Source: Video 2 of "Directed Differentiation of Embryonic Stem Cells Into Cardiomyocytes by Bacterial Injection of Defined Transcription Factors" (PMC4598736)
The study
The authors use a weakened strain of the bacterium Pseudomonas aeruginosa to inject three heart-related transcription factors, Gata4, Mef2c and Tbx5 (together GMT), as proteins into mouse embryonic stem cells, and test what this does to their differentiation in embryoid bodies (aggregates of stem cells grown from hanging drops, then plated on gelatin-coated dishes).

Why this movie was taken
It shows live αMHC-GFP cell clusters in a 12-day-old embryoid body given three rounds of GMT delivery (days 5, 7 and 9 in the protocol). A companion movie shows an untreated, spontaneously differentiated embryoid body. Green is GFP driven by the α-cardiac myosin heavy chain promoter, a reporter for cardiomyocytes; cells without GFP appear dark. One panel, fluorescence only. The scale bar reads 200 µm. A Screencast-O-Matic mark at lower left is from the recording software. No clock is printed, and the frame interval and total duration of this movie are not stated.

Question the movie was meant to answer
How are the GFP-positive cells arranged in a treated embryoid body, and do they show any movement during the recording?

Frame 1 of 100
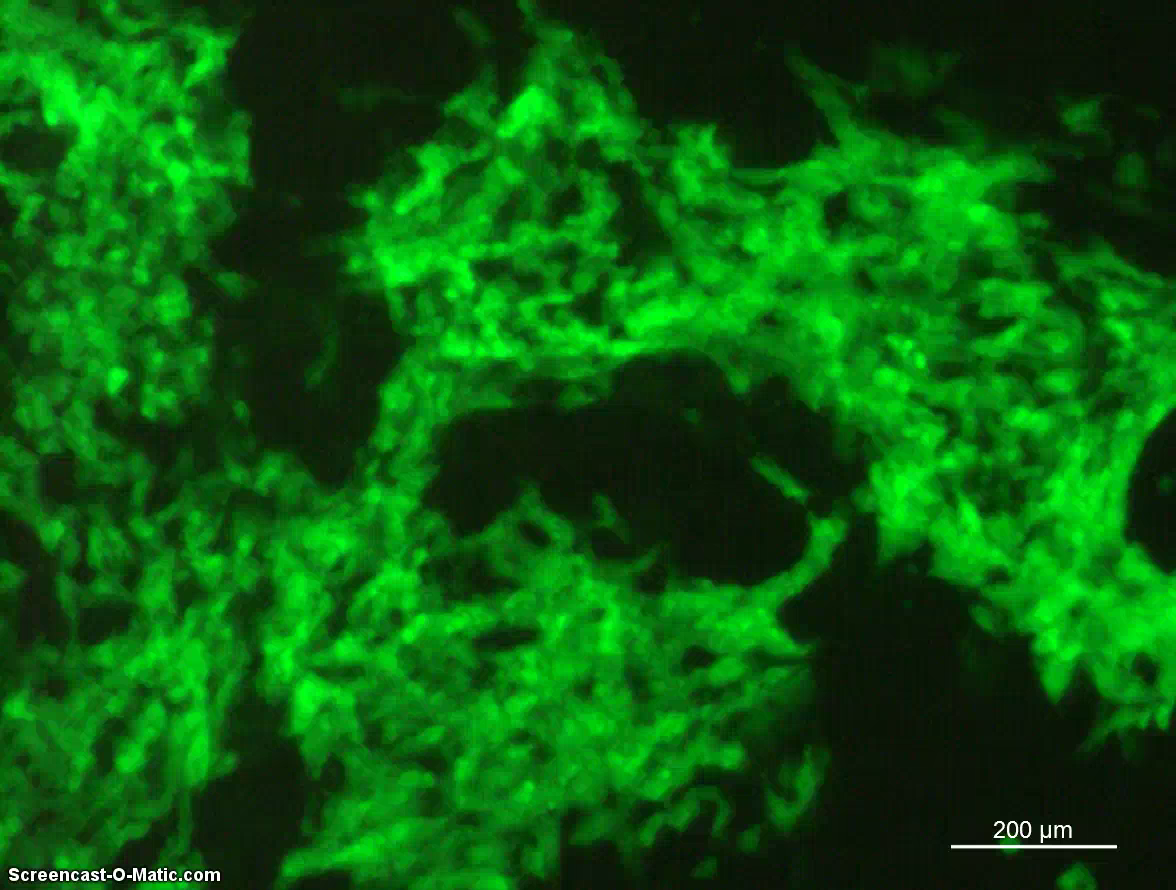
The embryoid body has produced cardiomyocytes in abundance by day 12: αMHC-GFP cells form a branching, nearly continuous network across about 1.4 mm, rather than a few isolated foci. αMHC is a motor protein of the sarcomere, so the reporter marks cells that have entered the cardiac muscle programme, though it does not prove that they contract. Gata4, Mef2c and Tbx5 are known to act together on cardiac genes. Because they were injected as proteins, last at day 9, the delivered pool has probably decayed (another bacterially injected protein, Cre, appeared to last well under 20 hours [PMC3029358]), leaving the cells' own genes to sustain the programme.

Many of the cells are elongated and packed into sheets, and narrow strands link neighbouring sheets, one curving along the edge of the large central gap. Brightness varies from cell to cell, probably reflecting both promoter activity and tissue thickness. The dark gaps are not empty: a companion bright-field recording of this same field shows cells across most of them, so they are largely filled by cells that have not switched on αMHC.

In working cardiac tissue, spontaneously firing cells depolarise their neighbours through gap junctions, and calcium release then drives sarcomere shortening. If these clusters are coupled, they should twitch together and tug on the strands. One frame cannot show beating, and the effect of GMT needs the untreated companion for comparison.

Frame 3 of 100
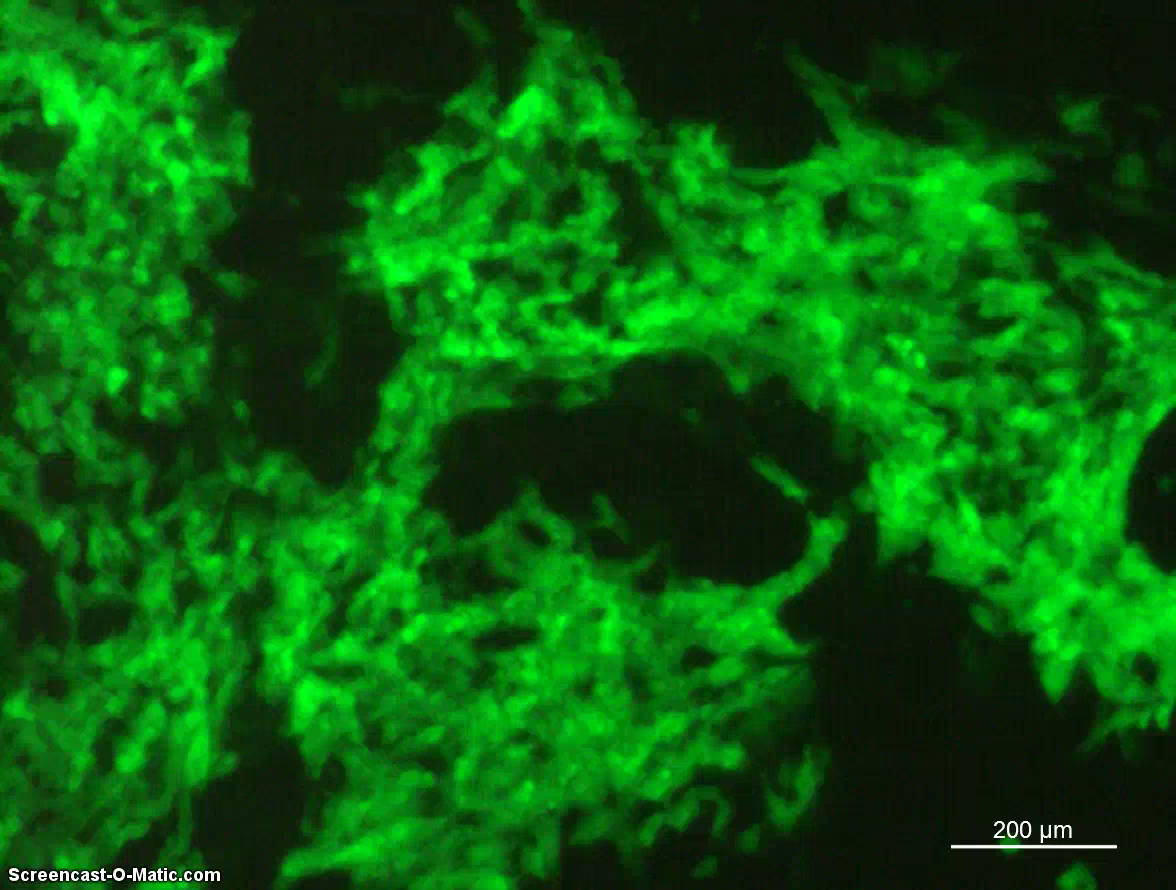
The cardiomyocyte network stays at rest over these first three frames. Sheets, linking strands and the curved strand beside the central gap all keep their shape and position, and no cell visibly shortens or pulls on its neighbours. GFP brightness is also steady, as expected for a stable protein whose level follows gene expression over hours and does not report the calcium rise of each beat.

This stillness does not show that the cells cannot contract. Beating heart muscle relaxes between beats while calcium is pumped back into its stores and pacemaker-like cells drift toward their next firing threshold, so the network may simply be in such a pause. With an unknown frame interval, these frames could span only a small part of one cycle. Cells that express the reporter but have immature sarcomeres or weak coupling would look the same.

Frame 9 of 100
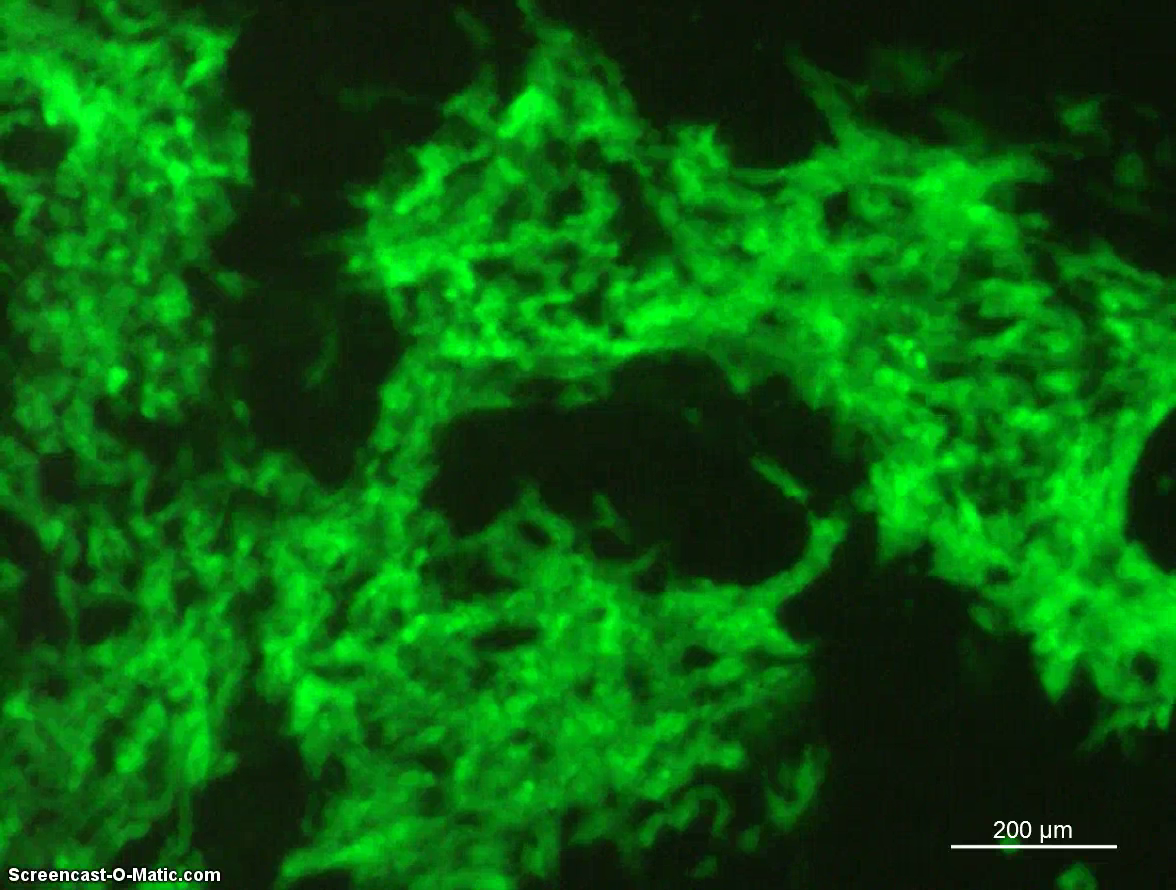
The cardiomyocyte network beats: between frames 3 and 9 it contracts and relaxes once. The sheet across the gap from the central network shortens first. By frames 5 and 6 its free edge is pulled about 7 µm back from the gap, while its brightest small cell moves about 3 µm in a different direction, toward the same interior region. Such convergence is what shortening sarcomeres produce, and stage drift could not. The other sheets have by then moved only about 1 to 1.5 µm.

By frames 7 and 8 the far sheet is largely relaxed and the sheet beside the central gap is at its shortest, its lower part pulled up to about 6 µm and the cells on its smooth margin nearly 5 µm, mostly along the margin. All sheets are back in place by frame 9. A contraction that appears in one sheet and then in the next suggests an impulse passing from cell to cell, probably through gap junctions, with calcium release driving the shortening and calcium removal the recoil. The movie reports only movement, so the electrical and calcium steps are inferred. The slender cell beside the tip of the curved strand moves 1 µm or less, probably because it is held by the dish rather than by the beating sheets.

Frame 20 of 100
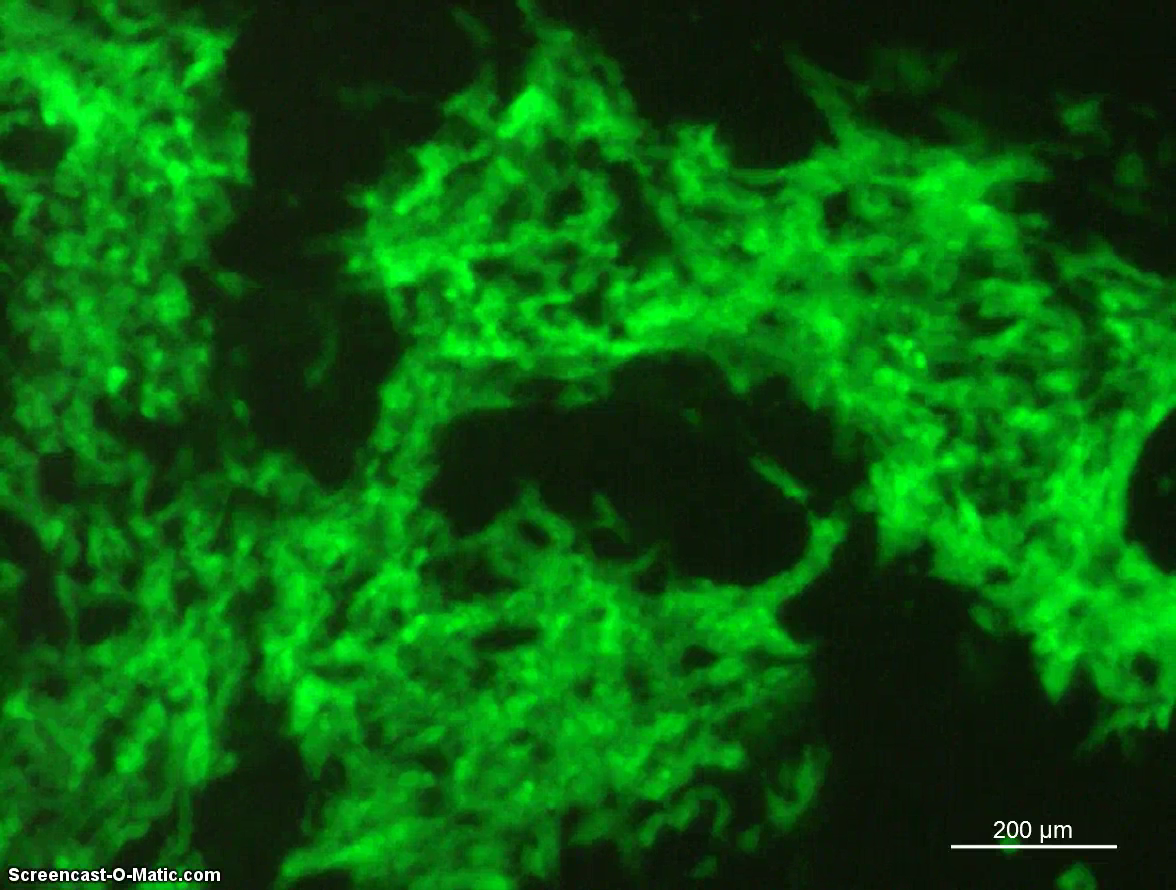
The cardiomyocyte network rests between beats from frame 9 to frame 18, then begins to contract again at frames 19 and 20, and once more the sheet across the gap leads. The upper part of that sheet shifts by about 1.4 µm and its lower part by less, while the sheets around the central gap are still within 0.3 µm of their resting position. The rest is true relaxation: every sheet had returned to the place it held before the first beat, so the tissue recoils elastically instead of creeping.

A second contraction starting in the same sheet, about 14 frames after the first, suggests that this part of the tissue, or tissue just outside the field next to it, holds the cells that fire first. In pacemaker-like cells the membrane drifts back to threshold during the rest, which would set this interval. The movie shows where movement starts, not where the voltage starts, and in sheets of human stem cell-derived cardiomyocytes contraction did not always begin in the order of electrical excitation [PMC7511828]. No rate can be given without the frame interval.

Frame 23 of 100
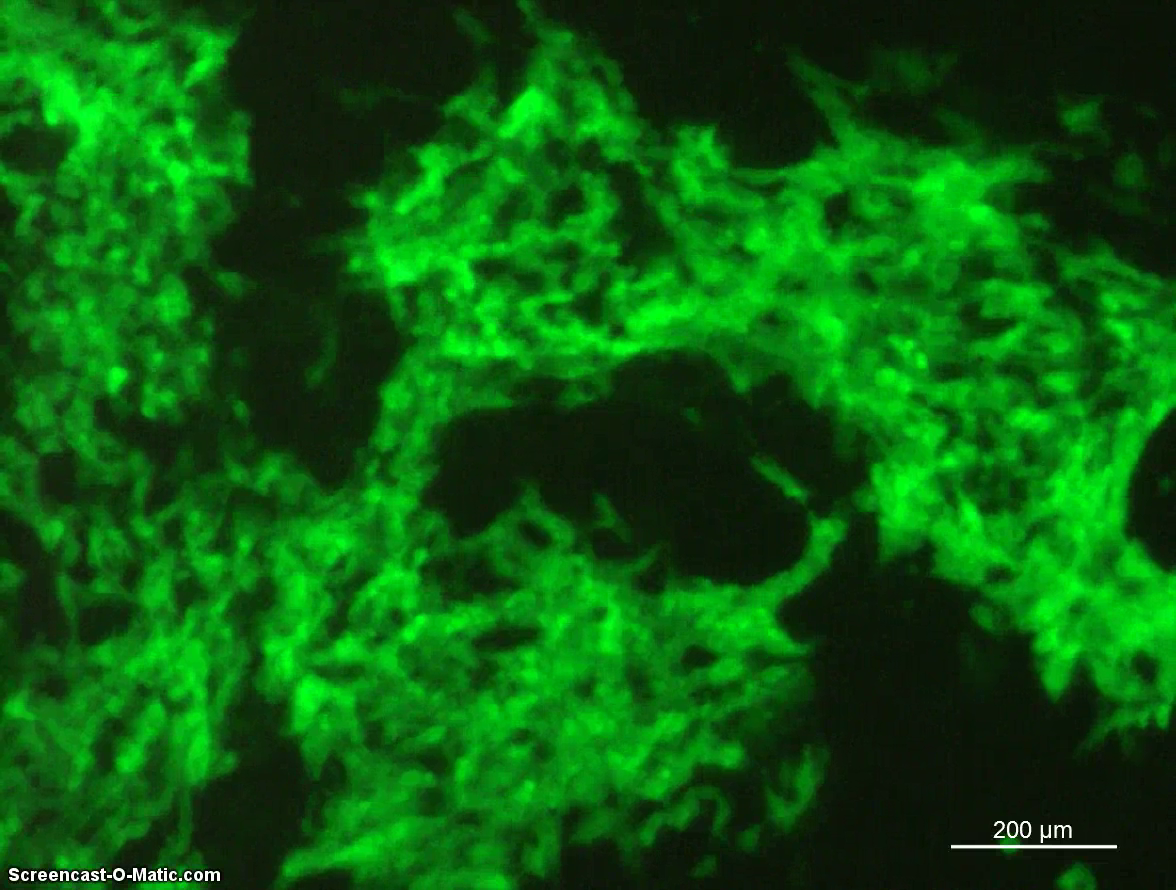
The whole cardiomyocyte network contracts together at frames 21 and 22 and has mostly relaxed by frame 23. The movement that began in the far sheet has now spread to every sheet: typical cells are displaced about 2 to 4 µm, and those in the lower part of the sheet beside the central gap by about 6 µm. In the sheet above the central gap, the margin facing the far sheet is drawn inward by about 5 µm and the top of the sheet moves down, so cells converge on the interior from different sides.

Convergence inside each sheet means that the cells there are themselves shortening, not just being towed by a neighbour. Near-simultaneous shortening across more than a millimetre is what electrical coupling would produce. The narrow column joining the upper sheet to the tissue below moves only about half a micrometre, probably because it is pulled almost equally from both ends. At frame 23 the far and upper sheets are nearly back in place, while the sheet beside the central gap is still about 1 µm short of its resting position, in keeping with its later start.

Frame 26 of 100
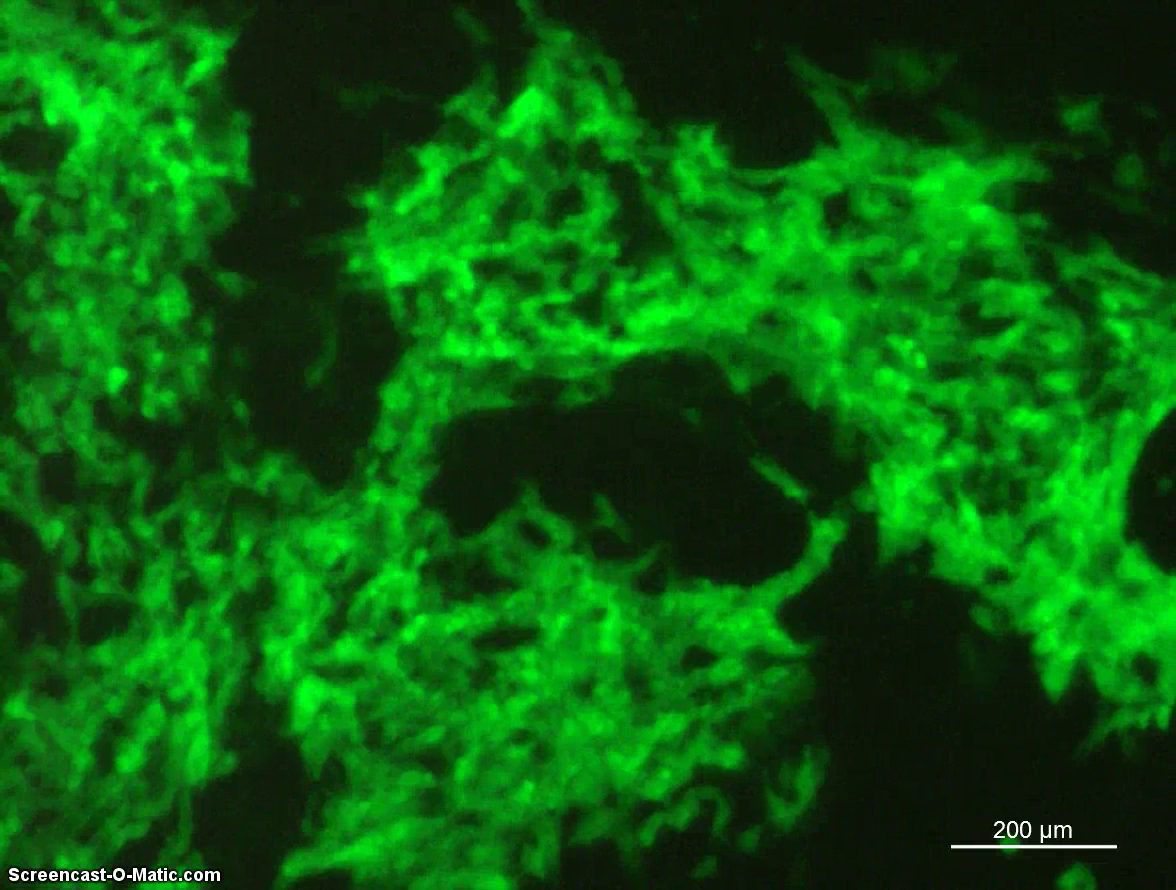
The cardiomyocyte network completes its relaxation from frame 23 to frame 26, and the sheet beside the central gap is the last to recover. The elongated αMHC-GFP cells along its smooth, curved margin are still displaced by about 3 µm at frame 23, mostly along the margin, and are back in place by frame 26, when all the sheets are at rest. Relaxation fits calcium being pumped back into its stores, cross-bridges releasing and the stretched tissue recoiling, though the movie shows only the recoil.

Sarcomeres usually line up with a cell's long axis, so margin cells that contract should pull chiefly along the margin, as they do here. Their alignment may also reflect steady tension along a free tissue edge, which non-beating cells can generate through actomyosin too. The late recovery of this sheet matches its late contraction in the first beat, so the delay between sheets repeats from beat to beat.

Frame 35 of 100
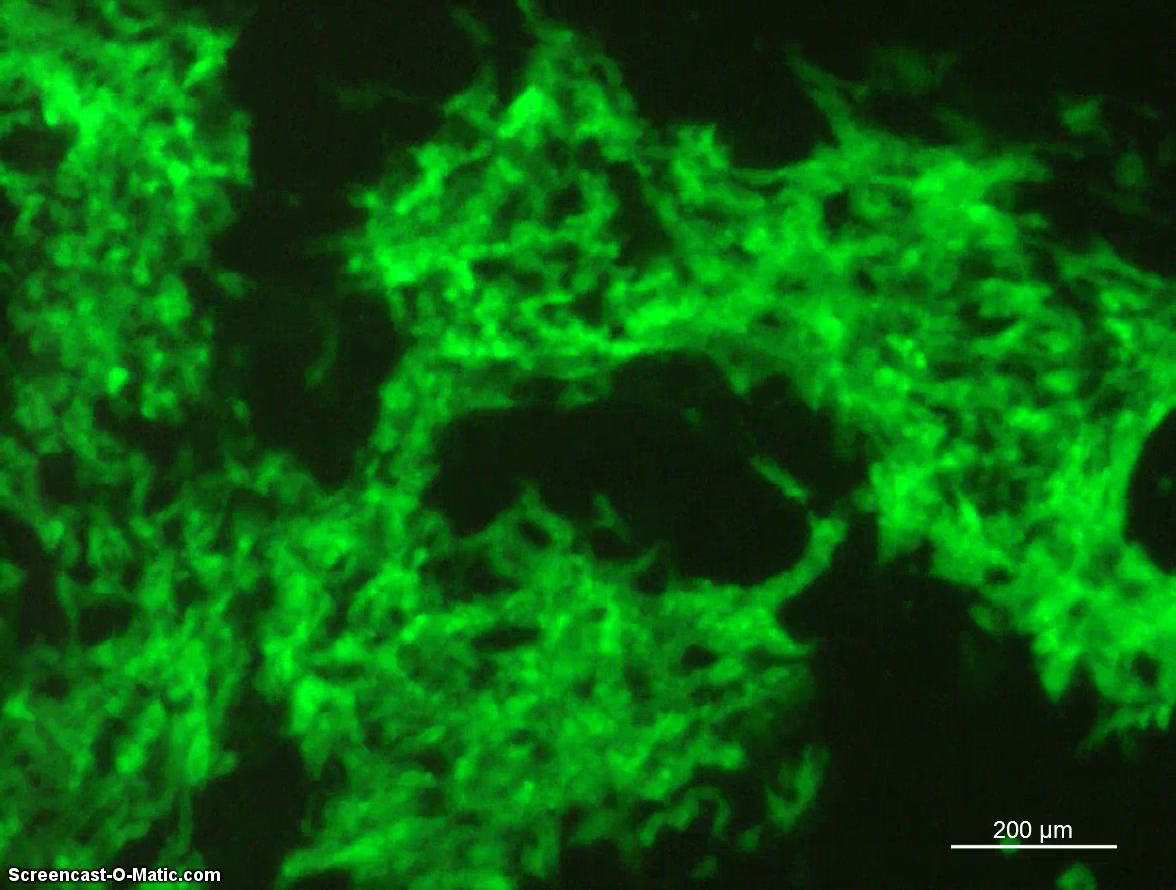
The cardiomyocyte network rests from frame 26 to frame 35, between its second beat and the next. Every sheet stays within about 0.2 µm of its resting position: the very bright cells beside the central gap keep their spacing, and the curved strand and the slender cell near its tip are not pulled. After two clear contractions, this stillness is diastole, the relaxed phase of the cycle, and not a failure to contract.

Return to the same resting position each time suggests that the sheets are anchored to the dish and to the surrounding cells, which act as a spring that restores their length. In pacemaker-like cells generally, the membrane potential climbs back toward threshold in this phase while calcium stores refill. GFP reports neither process; the reporter protein simply persists, and its steady brightness means that the movements seen so far are not brightness changes.

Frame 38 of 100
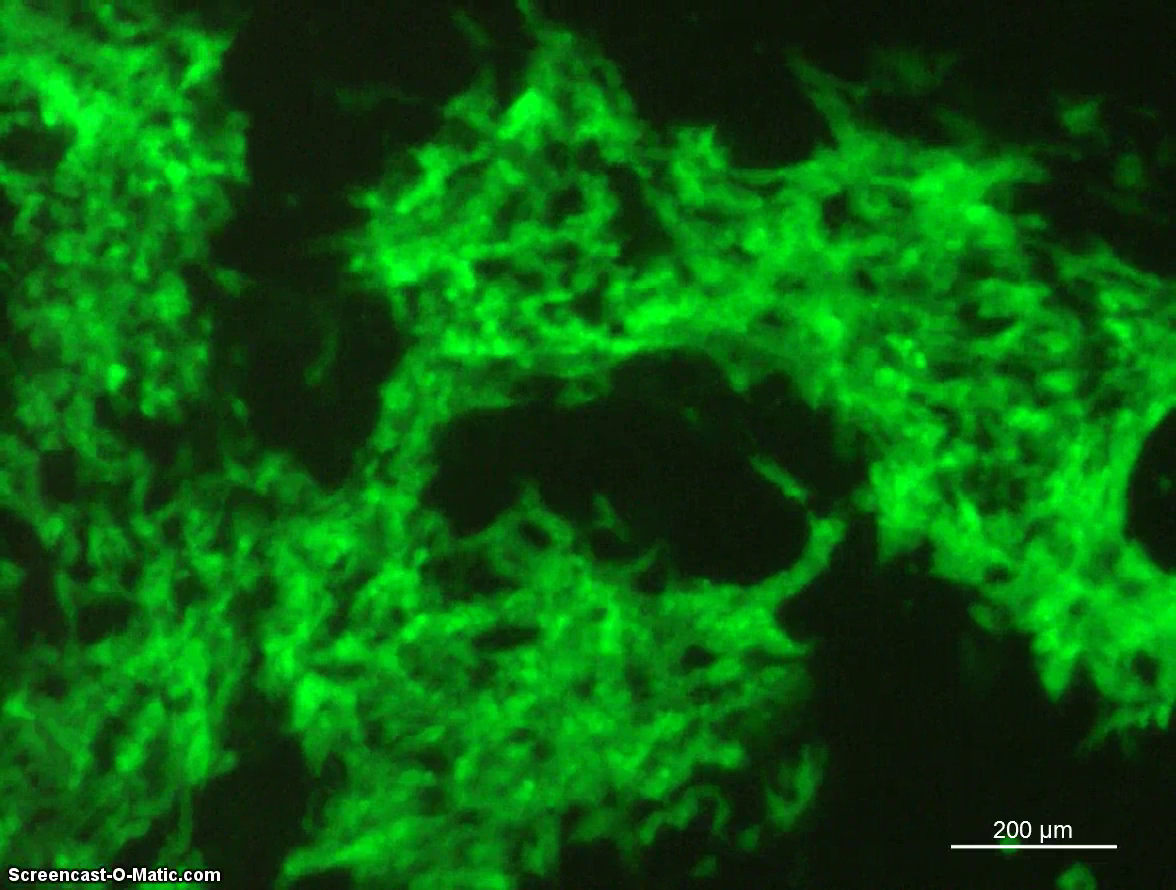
The third beat has begun: by frame 36 the sheet across the gap has contracted, and it is still drawn in at frame 38. Its free edge lies about 7 µm back from its resting place, cells near its upper interior are displaced by up to about 9 µm, and its brightest small cell has moved nearly 4 µm. The deeper cells move one way and those at the edge another, both toward the interior, so the sheet is shortening.

The rest of the network has only started to move. The margin of the upper sheet is drawn in by about 2 µm, and the sheet beside the central gap by about 1 µm, while the column opposite the far sheet shifts less than that. The far sheet is therefore ahead of its neighbours, as it was in both earlier beats. The simplest reading is that excitation reaches this sheet first and then travels through coupled cells, although some of the small early movement elsewhere could be a passive pull. The held position may overstate how long the tissue stays short, because the recording shows each camera image for two or three frames.

